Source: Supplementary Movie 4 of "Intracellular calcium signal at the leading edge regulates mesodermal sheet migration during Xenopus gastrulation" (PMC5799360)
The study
The authors film intracellular calcium in the leading edge mesoderm (LEM) of Xenopus laevis gastrulae, in opened embryos and explants, and test with drugs what calcium does there.

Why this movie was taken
It is a closer view (20x objective) of leader cells in a dorsal marginal zone (DMZ) explant that includes the LEM, cut at early gastrula and placed on fibronectin-coated glass; no drug is listed. Left: membrane-targeted RFP, showing cell outlines. Right: YFP/CFP ratio of the FRET calcium sensor YC-Nano3GS in pseudocolour; the ratio rises with calcium, but no colour bar is shown. Black areas lie outside the tissue; ratio speckle there is not a cell signal. Spinning-disk confocal. The printed clock runs from 0' to 88' (apparently minutes), about 4 min per frame over 23 frames. No scale bar is visible.

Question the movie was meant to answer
Does calcium change over time in the leader cells of the explant, and if so, where in the tissue and within each cell?

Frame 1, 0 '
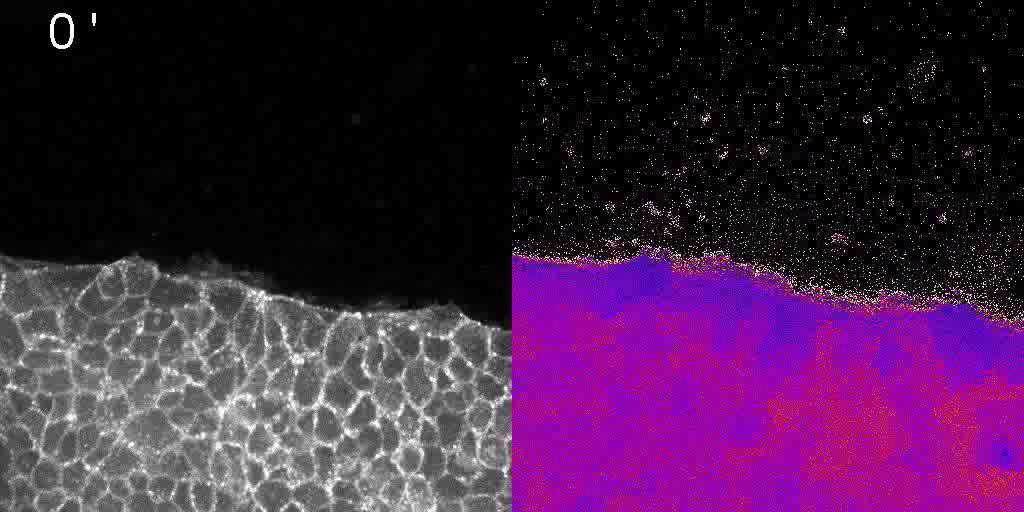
The leading edge mesoderm is a cohesive sheet that, in the gastrula, crawls across the fibronectin-coated blastocoel roof toward the animal pole. From other work, its cells grip fibronectin through integrins, hold one another through C-cadherin, and extend lamellipodia forward; leaders meet free substrate on one side and followers on the other. Calcium, from internal stores or entry, could act here through actomyosin contraction, protrusion and adhesion turnover. Which treatment this explant had is uncertain. The paper supplies these same frames again as Supplementary Movie 5, listed as a BAPTA-AM-treated explant at 10x, and the cells match the size of those in its 10x explants, not its 20x ones. So these cells are probably loaded with a calcium buffer, not the untreated leaders the caption names.

At the start the explant is an intact sheet: membrane-RFP outlines packed polygonal cells with continuous contacts, ending in a fairly smooth margin. Faint, thin membrane beyond parts of that margin is probably early lamellipodia.

Calcium appears near rest, as no cell stands out with a strongly raised YFP/CFP ratio; in the untreated 10x explant a leader is already strongly raised at its first frame. Several margin cells sit below the tissue behind them, but others at the margin still read like followers, so a low ratio is not yet common to all leaders. Tissue thickness could contribute. The speckled high values along the very edge come where sensor signal is weak, so they are not evidence of calcium in protrusions.

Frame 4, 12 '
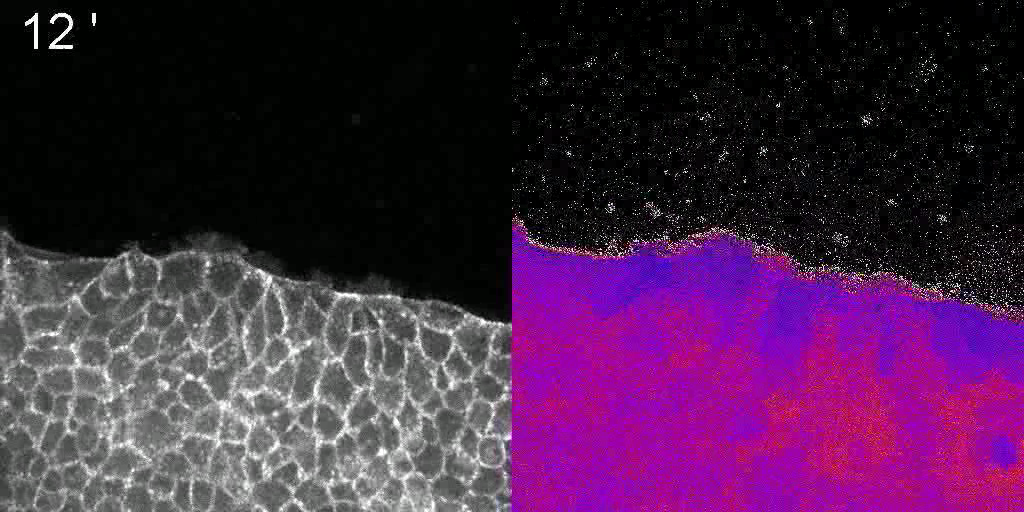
The leaders have begun to crawl onto the fibronectin, but unevenly and without losing contact with their followers. The central leaders and a third group farther along each push the margin forward by about two-thirds to three-quarters of a cell diameter, with thin membrane fringes spreading ahead; these fringes come and go in place along the margin, which supports reading them as lamellipodia. Leaders at the near end of the margin also move out. The stretch between them and the central leaders, and the far end of the margin, gain only about a fifth of a cell, so the near stretch is drawn into a smooth concave arc, probably under tension.

The movement fades quickly with depth: leaders gain nearly half a cell on average, the third row very little and deeper cells almost nothing. The front is therefore pulling away from a nearly stationary sheet, and several cells just behind it have lengthened toward the free edge. Leaders pulling through cadherin contacts would do this, though the followers' own crawling could too.

Calcium shows no clear rise in any cell over these 12 minutes. In the untreated explant, filmed at the same 4-minute interval, leaders are raised in every frame of this period, so the silence here is more than sparse sampling and fits buffered calcium. The lower-ratio areas near the front now match individual cells better, which favours cell-to-cell differences over thickness alone.

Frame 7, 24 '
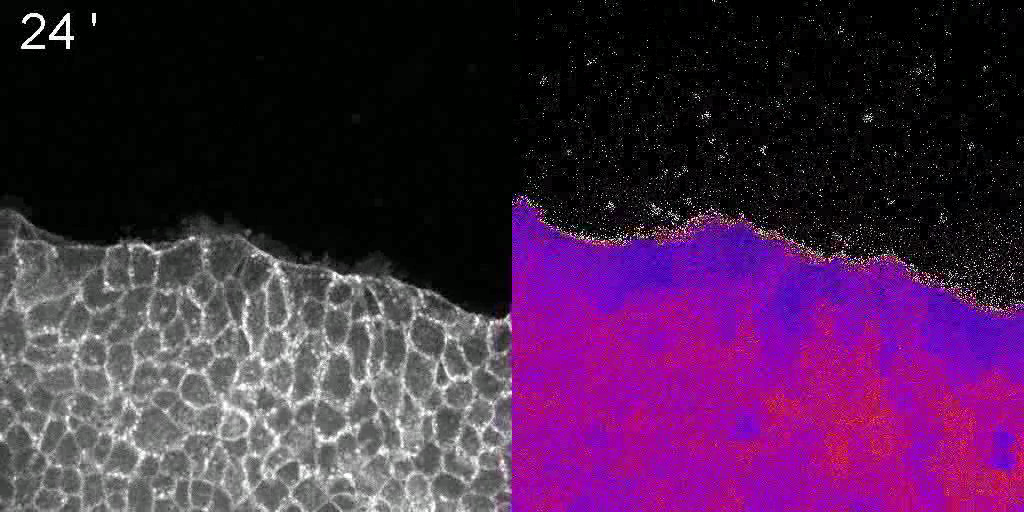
The front keeps advancing without breaking, and leadership is now shared. Leaders at the near end of the margin move farthest, by about a full cell diameter, with their own fringe and a clear bulge; the central and third groups keep their lamellipodia and gain about two-thirds of a cell. The concave arc between the near-end and central leaders also moves up, by less, so its cells are either crawling themselves or being drawn along. The far end scarcely moves. Membrane-RFP shows no gap opening between leaders and followers, so adhesions hold even though cells four or more rows back stay almost in place.

Calcium again shows no clear rise in any cell, including the newly advancing ones, so a sustained elevation does not accompany their start. The ratio changes the other way: the central leaders, which began only slightly below the followers, now read as low as the lowest margin cells, while the third group has only begun to fall. A few single cells deep in the sheet are also low, so low ratio is not exclusive to leaders. The fall may be real, or may come from cells thinning and losing haze from the tissue above as they spread out.

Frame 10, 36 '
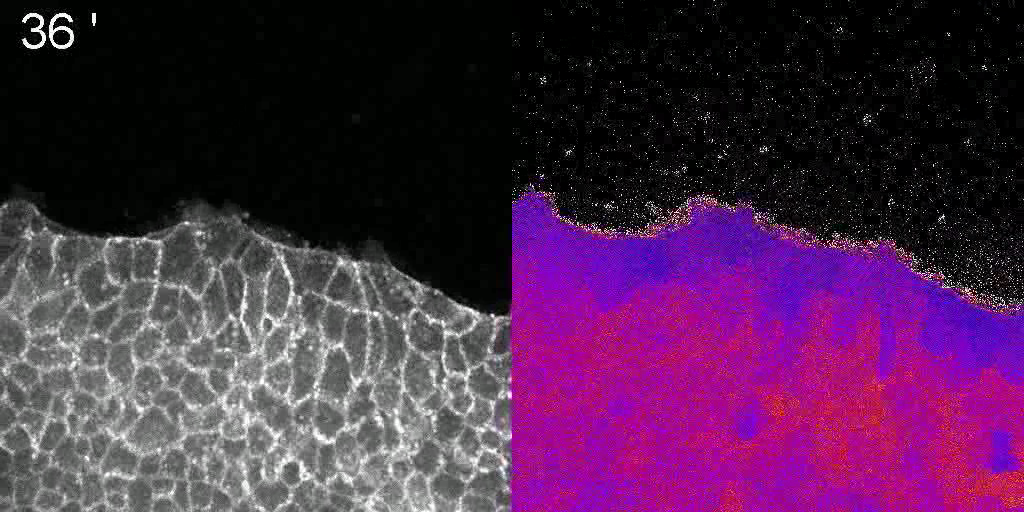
The front keeps crawling, and its leading points pull further ahead of the stretches between them. Three groups of leaders, each with a lamellipodial fringe, advance by about a third to a half of a cell, while parts of the first arc gain half that or less, and the arc has deepened. Cells in the rows just behind the front are now clearly longer and aligned toward the free edge, with unbroken contacts, while cells deeper in the sheet hardly move. This fits tension passing back through cadherin junctions and stretching the near followers, though followers crawling forward themselves would look similar.

Calcium still shows no rise in any leader. The low-ratio band is becoming more continuous along the margin, partly because leaders on either side close in front of a wedge of tissue with follower-like ratio that had reached the edge. Behind it the followers step slightly higher at 32'; because the step comes in one frame and across the whole tissue, it is probably an imaging change, not calcium. One thin, elongated follower stays low between higher neighbours, so the ratio follows cell identity and not just distance from the edge.

Also at 32', one small patch deep in the sheet, at the limit of the view, reads higher and is back down at 36'. It is a weak candidate for a brief follower rise.

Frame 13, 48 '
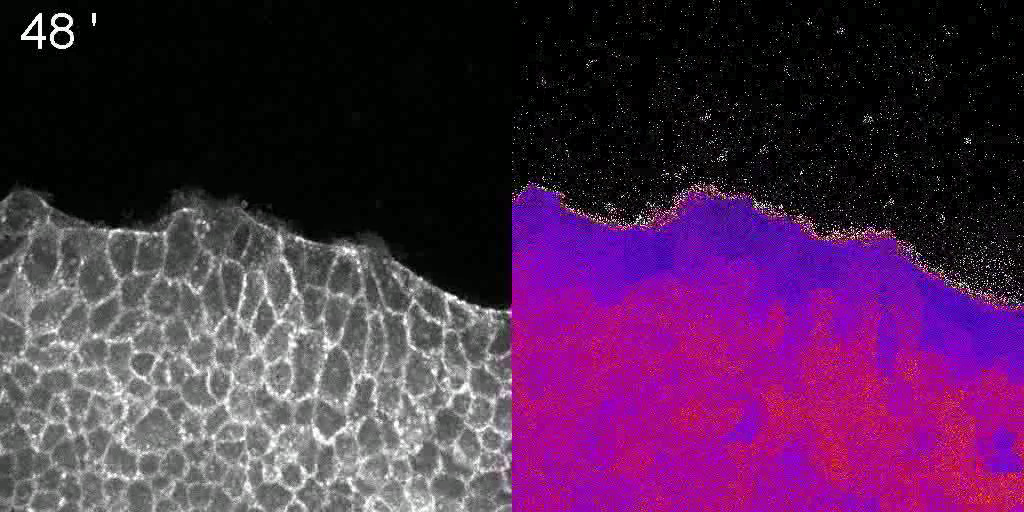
The front keeps crawling, slightly more slowly and still unevenly: leaders and the nearer arcs mostly gain a quarter to a half of a cell, while the long arc beyond the third group falls behind with about a tenth. Lamellipodial fringes stay on the same leading groups. Followers just behind the front are strongly elongated toward it, with unbroken membrane-RFP contacts, so traction at the front and adhesion to a nearly stationary sheet still seem balanced.

Calcium shows a clearer candidate transient, and it is not in a leader. At 44', one patch several rows behind the front, about one cell in size, rises above its neighbours; it was not raised at 40' and is gone by 48', so it lasted under about 8 minutes. A fainter patch roughly two cells farther back rises and falls in the same frame, while the cells between them stay level, so this is not a wave passing visibly from cell to cell. Store release or brief calcium entry could produce such rises, and a local sensor artefact remains possible. Both are far weaker than the leader spikes of the untreated explant, as expected for small rises in buffered cells.

Leaders show no spike. The near-end and central leaders are now all low, and the third group is still falling, so the band has filled in from leader to leader.

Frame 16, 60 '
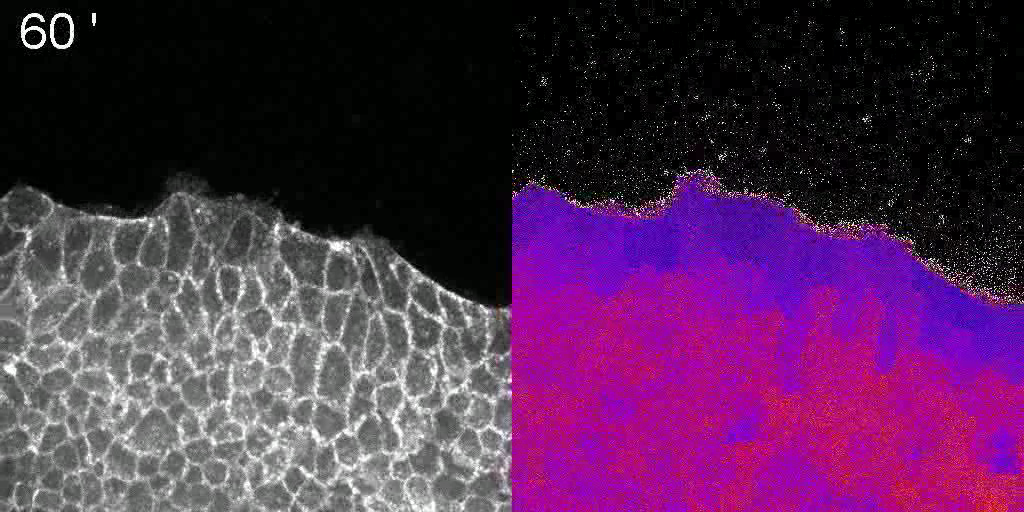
The sheet is still spreading, but more slowly, by about a quarter of a cell on average, and unevenly again. The central leaders narrow into a sharper point with a lamellipodial fringe at its tip. The concave arc beside them now gains more than the tip, up to half a cell, and by 60' bears a thin fringe of its own, so its cells have begun to crawl and not only follow. The long far arc barely moves.

Behind this arc, a follower two to three rows back almost certainly divides: it is a single rounded cell at 56' and two small round cells with membrane between them at 60'. A few rows behind the central tip, a tiny new outline appears at a junction between cells, possibly a cell arriving from a deeper layer. Contacts otherwise stay closed. Both events would add cells to a region that is being stretched, without loosening it.

Calcium shows no transient in leaders, and the patch that rose at 44' does not fire again. The deep patch at the limit of the view that flashed at 32' reads high on and off, too near the edge of the image to trust. The dividing cell shows no clear rise in these frames. Leaders sharpen and start protrusions without a clear rise in their cell bodies; the higher speckle at the tip lies in thin, dim membrane and cannot be read as local calcium.

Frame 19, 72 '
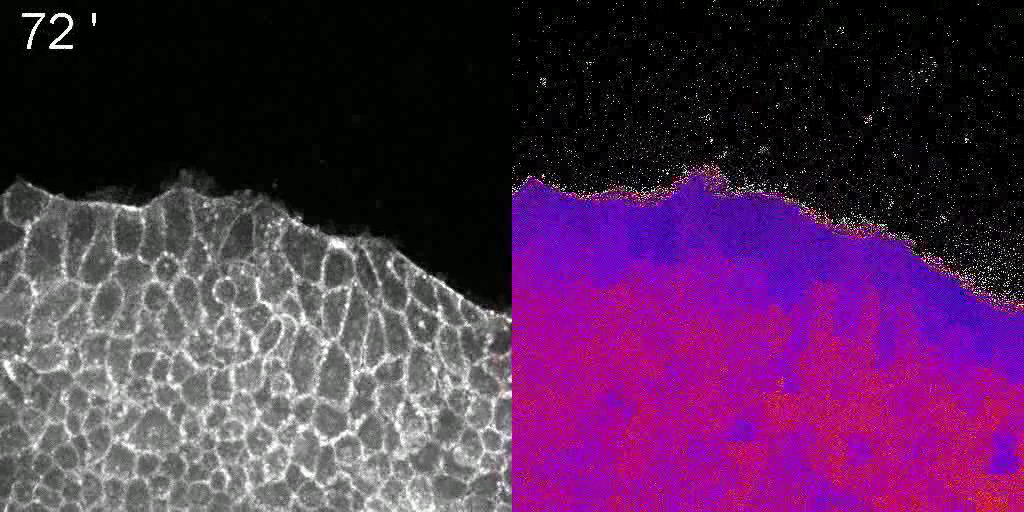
The lagging leaders are catching up. The cells of the concave arc beside the central tip widen their lamellipodial fringe on the fibronectin and advance by up to half a cell, flattening the arc while the outer limit of the tip gains little. This favours active crawling there over passive dragging. The long far arc still makes no clear headway, so traction remains uneven.

Followers just behind the front are changing too. The two small round daughters of the cell that divided behind the arc stay side by side and now stand out clearly. The tiny outline behind the central tip widens from 64' and becomes a full, elongated cell by 72', squeezing between neighbours. That is what a cell moving down into the imaged layer would look like; other work shows cells intercalating toward the substrate in DMZ explants (PMC11360141). On average the second row is less stretched than at 48', as expected if division and insertion relieve it.

Another weak calcium candidate appears at 64', in a roughly cell-sized patch deep behind the front. It was absent at 60' and gone by 68', its neighbours did not follow, and it is smaller than the rise at 44'. The newly protruding arc cells and the tip stay low, so renewed crawling again occurs without a visible rise.

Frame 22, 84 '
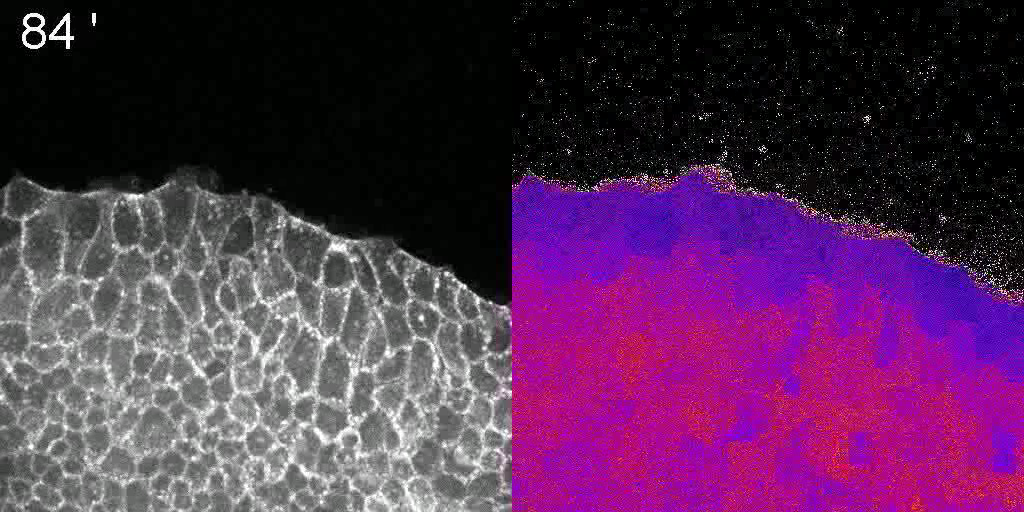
The last laggards join in, so the margin is evening out. The concave arc beside the central tip gains another third of a cell and is nearly level with its neighbours, still bearing a faint lamellipodial fringe. The outer part of the long far arc, which had stalled, now moves forward by about the same amount; its own traction or pulling by neighbouring leaders could drive this. The tip and the margin just beyond it hardly advance. Contacts stay closed, so the sheet remains coherent, and the deeper followers still hold their places.

The two daughters of the divided cell remain as separate neighbours behind the arc, and the cell that emerged behind the central tip keeps its place in the row, so both additions last.

Calcium shows two weak, small patches at 80', deep behind the front and about one to two cells apart; both are absent at 76' and have gone at 84'. They rise less than the patch at 44' and may be noise or residual calcium rises. Leaders in both advancing arcs keep low ratios, so late catching up again needs no visible rise. Another follower area drifts higher over several frames, without a sharp onset, which looks more like slow resting-level change or imaging than a signalling burst.

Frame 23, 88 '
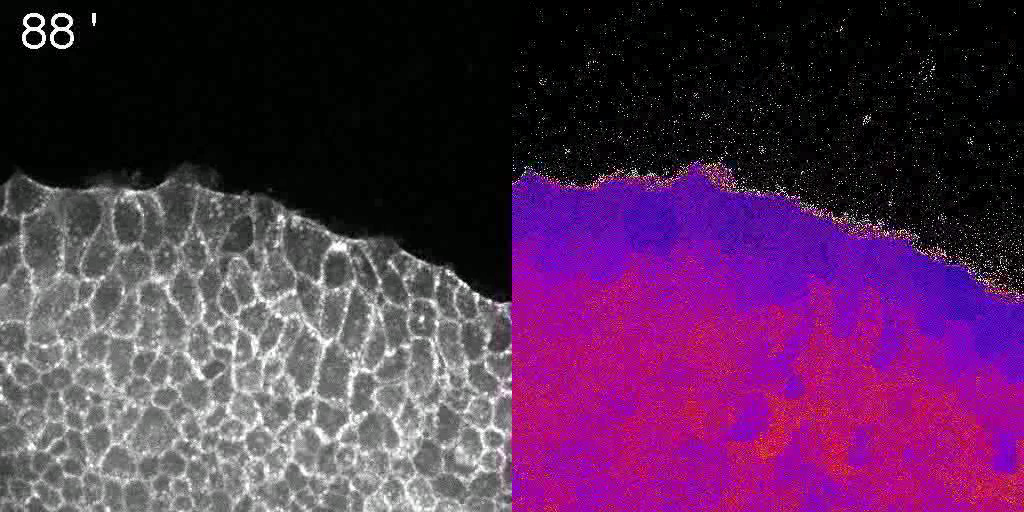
The front creeps on at the slow pace it has kept for the last half hour, well under a tenth of a cell in these 4 minutes, or roughly 40 per cent of its early rate. The central tip and the arc beside it still bear thin membrane fringes, and contacts behind them stay closed, so this is continued slow crawling with no sign of a halt or retraction.

Calcium shows no rise in the leaders. Deep in the sheet, a narrow crescent beside an isolated low follower is suddenly higher than at 84', by about as much as the patch at 64'; the movie ends before it can be seen to fall. The low cell keeps its own level, which again favours cell-specific resting calcium or sensor amount. A diffuse follower patch that had been slightly high fades.

Over 88 minutes, then, the front advanced about two and a half cell diameters while cells four or more rows back hardly moved, so the sheet spread from its edge. No leader spiked, whereas the untreated explant filmed at the same interval has raised leaders in every frame. If this is the BAPTA-loaded explant, as seems likely, crawling survives without visible leader transients, though it may be slower. A few weak, brief rises came only in deep followers. Very fast changes, or changes confined to thin lamellipodia, could still have escaped.

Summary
The explant's mesoderm spreads from its edge while staying a cohesive sheet. Leaders extend lamellipodia onto fibronectin while closed cell contacts, known from other work to depend on C-cadherin, keep followers attached. The margin gains about two and a half cell diameters in 88 minutes, but movement fades within about three rows and deeper cells hardly move. Central and third-group leaders moved out by 12' and near-end leaders by 24', leaving a concave arc between, and near followers became elongated toward the free edge, most clearly at 48'. This fits leader traction balanced by tension through the sheet, though followers may also crawl. The arc put out its own lamellipodia by 60' and had nearly caught up by 84'. Advance slowed from about a sixth of a cell per frame early to less than a tenth after 52'. From 60', one follower divided and another cell appeared to insert into the row. Through all this no leader showed a calcium rise. The low-ratio zone, patchy at 0', filled in along the margin by about 60' as successive leader groups fell to a low ratio.

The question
In this footage, no leader transient appears from 0' to 88', even as cells start, lead or catch up. Sparse sampling is not enough to explain this: in the untreated explant of Supplementary Movie 3, with the same 4-minute interval and a similar resting ratio deep in the tissue, bright leader cells appear in every frame. The likeliest reason is that this is the BAPTA-AM explant. The same frames are supplied as Supplementary Movie 5 under that label, and cell size fits 10x, so the caption promising wave-like leader transients probably belongs to other footage. Where it is untreated, the paper's other footage answers the question: calcium rises in cells at the front and, at 30-second sampling in Supplementary Movie 1, a rise starts at a leader's free edge, spreads through the cell and is followed by a neighbour's rise. Here, what changes is slow: leaders fall relative to followers, which thinning, focus or bleaching could mimic. The only brief rises are weak ones in deep followers, at 32', 44' (two patches), 64', 80' and 88'; they may be residual calcium or noise. Within leaders, no reliable subcellular pattern can be read, because the high speckle at the edge comes from weak sensor signal.

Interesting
First, crawling goes on without visible leader transients, but the front advances only about half as far as in the untreated explant, slows where that one does not, and has narrower lamellipodial fringes. This suggests calcium helps sustain protrusion and speed and is not required for crawling. It rests on one explant each and on an inferred label; repeats with BAPTA and vehicle controls would test it.

Second, the concave arcs have a smooth, continuous membrane rim, clearest at 24' to 48', and the central one flattens as lamellipodia appear from 60'. A shared actomyosin cable might hold lagging leaders until they protrude. This is a guess; imaging actin and myosin and cutting the rim by laser would test it.

Third, the front moves away from a nearly fixed interior, so the rows between must stretch or gain cells. Both seem to happen: second-row cells lengthen until 48' and are less stretched by 72', after a division between 56' and 60' and a cell emerging at a junction from 60'. Intercalation toward the substrate is known in such explants (PMC11360141). I am fairly sure of the division and less sure of the insertion, which a change of focal plane could mimic locally. Stacks with a nuclear marker would decide.

Fourth, a few deep cells keep a low ratio beside higher neighbours from 0' to 88'. Their persistence is clear, its cause is not: resting calcium or unusual sensor levels. Calibrating with ionophore, or using a calcium-insensitive version, would separate these.

